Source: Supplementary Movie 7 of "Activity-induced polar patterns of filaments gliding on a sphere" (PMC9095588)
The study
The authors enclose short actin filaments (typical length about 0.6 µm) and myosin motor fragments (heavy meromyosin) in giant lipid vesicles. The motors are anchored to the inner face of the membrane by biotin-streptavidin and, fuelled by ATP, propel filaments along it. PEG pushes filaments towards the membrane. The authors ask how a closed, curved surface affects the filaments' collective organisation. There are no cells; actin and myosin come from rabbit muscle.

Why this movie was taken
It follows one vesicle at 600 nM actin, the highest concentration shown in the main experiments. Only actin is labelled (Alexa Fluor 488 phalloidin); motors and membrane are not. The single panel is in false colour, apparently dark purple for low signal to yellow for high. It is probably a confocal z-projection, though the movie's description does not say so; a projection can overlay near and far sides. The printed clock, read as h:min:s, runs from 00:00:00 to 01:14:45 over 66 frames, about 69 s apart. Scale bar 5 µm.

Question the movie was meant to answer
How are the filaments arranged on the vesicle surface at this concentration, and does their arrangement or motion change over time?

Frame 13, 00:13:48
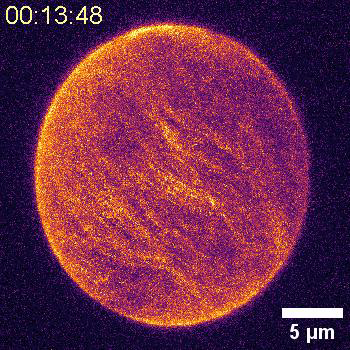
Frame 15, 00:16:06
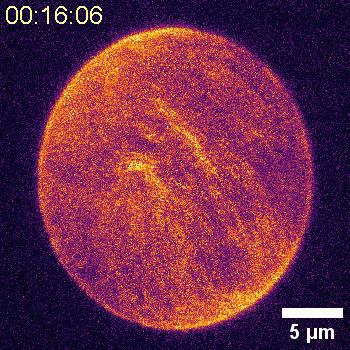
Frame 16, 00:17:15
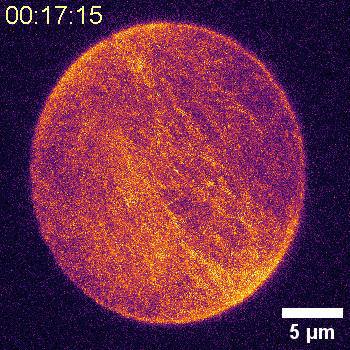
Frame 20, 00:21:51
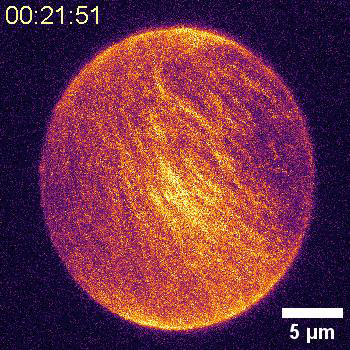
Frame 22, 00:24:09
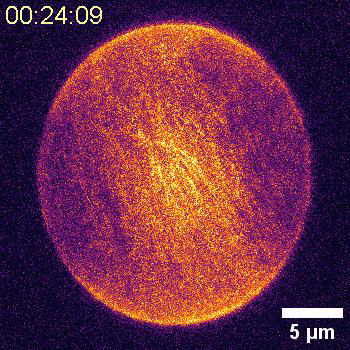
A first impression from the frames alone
Two separate sharp bends both shift toward their convex side at about stream speed. Seen: the bend at 00:14:57 reappears about 3 µm away at 00:16:06. The arched, actin-rich crest at 00:24:09 appears about 2.5-3 µm closer to the upper pole at 00:25:18. Each shift is toward the bend's outer, convex side, at roughly 40 nm/s if the same structure is followed. Both bends then straighten or vanish quickly. Established: comet-shaped +1/2 defects move head-first in extensile active nematics and tail-first in contractile ones; in a polar gliding system a bend could instead simply be carried by the stream. Inference: a repeated convex-side movement would give a sign for the active stress, or show that bends are advected. The notes described the first bend's speed, but not that both bends share a direction.

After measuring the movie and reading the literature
One actin bend drifts with the surrounding flow
In one actin-filled vesicle a sharp bend in the filament pattern moves about 3 µm in 69 seconds toward its rounded side, but straight filaments beside it move that way equally fast, so the bend looks carried along; the proposed second case is not a bend defect, and two later broad bends shift the opposite way.

What could not be tested comes first. The movie is a projection with 69 s between frames, only actin is visible and filament polarity is hidden. Near and far surfaces cannot be separated, nor gliding from rotation of the whole vesicle, and the cause of the fold is unseen.

Of the two bends proposed, one is a real fold. At 14:57 and 16:06 filament directions wind by half a turn around a point beneath the arch, at three smoothing scales, in at least 83% of noise resamplings. The same method finds the known defects in Movies 3 and 8 but did not track the one in Movie 4. The fold and its texture move toward its rounded side by about 3 µm in 69 s, 44 nm/s, well beyond vesicle drift. It cannot be followed securely afterwards.

The key test is whether it moves through its surroundings. Straight texture beside it moves up equally fast; along the fold's axis the excess is 0 ± 4 nm/s. A sideways difference of about 10 nm/s remains, so co-motion is not perfect. The direction therefore gives no evidence of self-propulsion or of a stress sign. It fits transport by the forming band, published at about 40 nm/s.

The second 'bend' is a front. The top edge of a bright patch climbs 2.4 µm between 24:09 and 25:18, but this is part of a longer advance. No half-integer core lies in it, and the lines converge like a tapered tip. It rides the same upward flow, so the two are not independent.

The reader's refutation test is partly met. Two broad bends, near 55 and 71 min, turn by 45-75 degrees and their edges shift toward the concave side at about 16 nm/s. These are bends and not point defects. Thus two of four examined shift each way.

Across four other movies opened, none shows a bend moving convex-side at stream speed. Movie 3's transient defect goes about 8 nm/s, mostly sideways, and Movie 8's jammed core is nearly still; neither is a matched control.

The paper reports transient +1/2 defects at merging and slow jammed ones. Figures 2-5 do not plot this fold, and the text calls bands not prone to bending. A reviewer asked whether defects move forward or backward; no sign was given. Theory supplies the extensile/contractile test and self-advection in polar nematics.

Conclusion: one brief fold in one vesicle over one interval, apparently carried by the flow. It is a modest new instance of a published kind.

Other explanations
1. Extensile-like self-propulsion of the defect (about 5%). For: head-first at about 44 nm/s. Against: no headward excess over straight neighbours; Movie 3 and 8 defects move at about 8 and 1 nm/s; two bends go concave-side.
2. Near and far surfaces overlaid in the z-projection make the apparent fold (about 10%). For: single projected channel; scattered weak cores in dark regions. Against: continuous bright arc, core at three scales in two frames, translating with high correlation. Not excluded without the stack.
3. Rigid rotation of vesicle or actin shell carrying everything (about 10%; a variant of being carried). For: all matched tiles of 14->15 move up together. Against: few tiles match in 15->16 or 22->23, and a sideways difference remains.
On the separate claim that two bends share a direction: two hand-picked cases, only one a fold, both in the same upward flow, so not independent.

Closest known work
Nearest, opened: PMC9095588, same system. Same: transient +1/2 defects at merging, stream and band speed of 40-50 nm/s. Left as new: a brief +1/2 fold in the band movie (1 vesicle, 1 interval) moving at band speed with no headward excess; direction not reported there.
PMC5121334, opened (passages): active nematic shell model; mean flow at a +1/2 defect follows its orientation if extensile, opposes it if contractile. Supplies the test; lacks polar self-propulsion.
PMC12423650, opened (passages): model adding self-advection of polar particles to half-integer nematic textures; theory, flat, no actin.
PMC9894751, abstract only: microtubules steered by half-integer defects in a passive actin nematic.
Sciortino & Bausch 2021 (PNAS), flat membranes: known only through the source; not found in search, not opened, so it may already show such folds.

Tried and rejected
Drift, saturation and duplicate frames as causes. A single-scale winding map gave many scattered pairs, so bootstrap support at three scales was required. Whole-centre correlation beat the null in only 20 of 65 pairs, so no movie-long flow field is claimed. Following the core to f16: not secure. A check stopped with an error after printing f19-26 values. Head-axis sign was reversed on a synthetic comet and corrected; a check uses the corrected sign. First Movie 8 tracking was badly registered and replaced. My earlier 6 nm/s bend-neighbour difference (three tiles) is replaced by the resampled one, which is larger sideways but zero along the head axis. My first draft also called one opened movie Movie 5; it is Movie 2. Its statement that Movie 8's arch moves concave-side holds for the bright crest, but the winding core is nearly still.

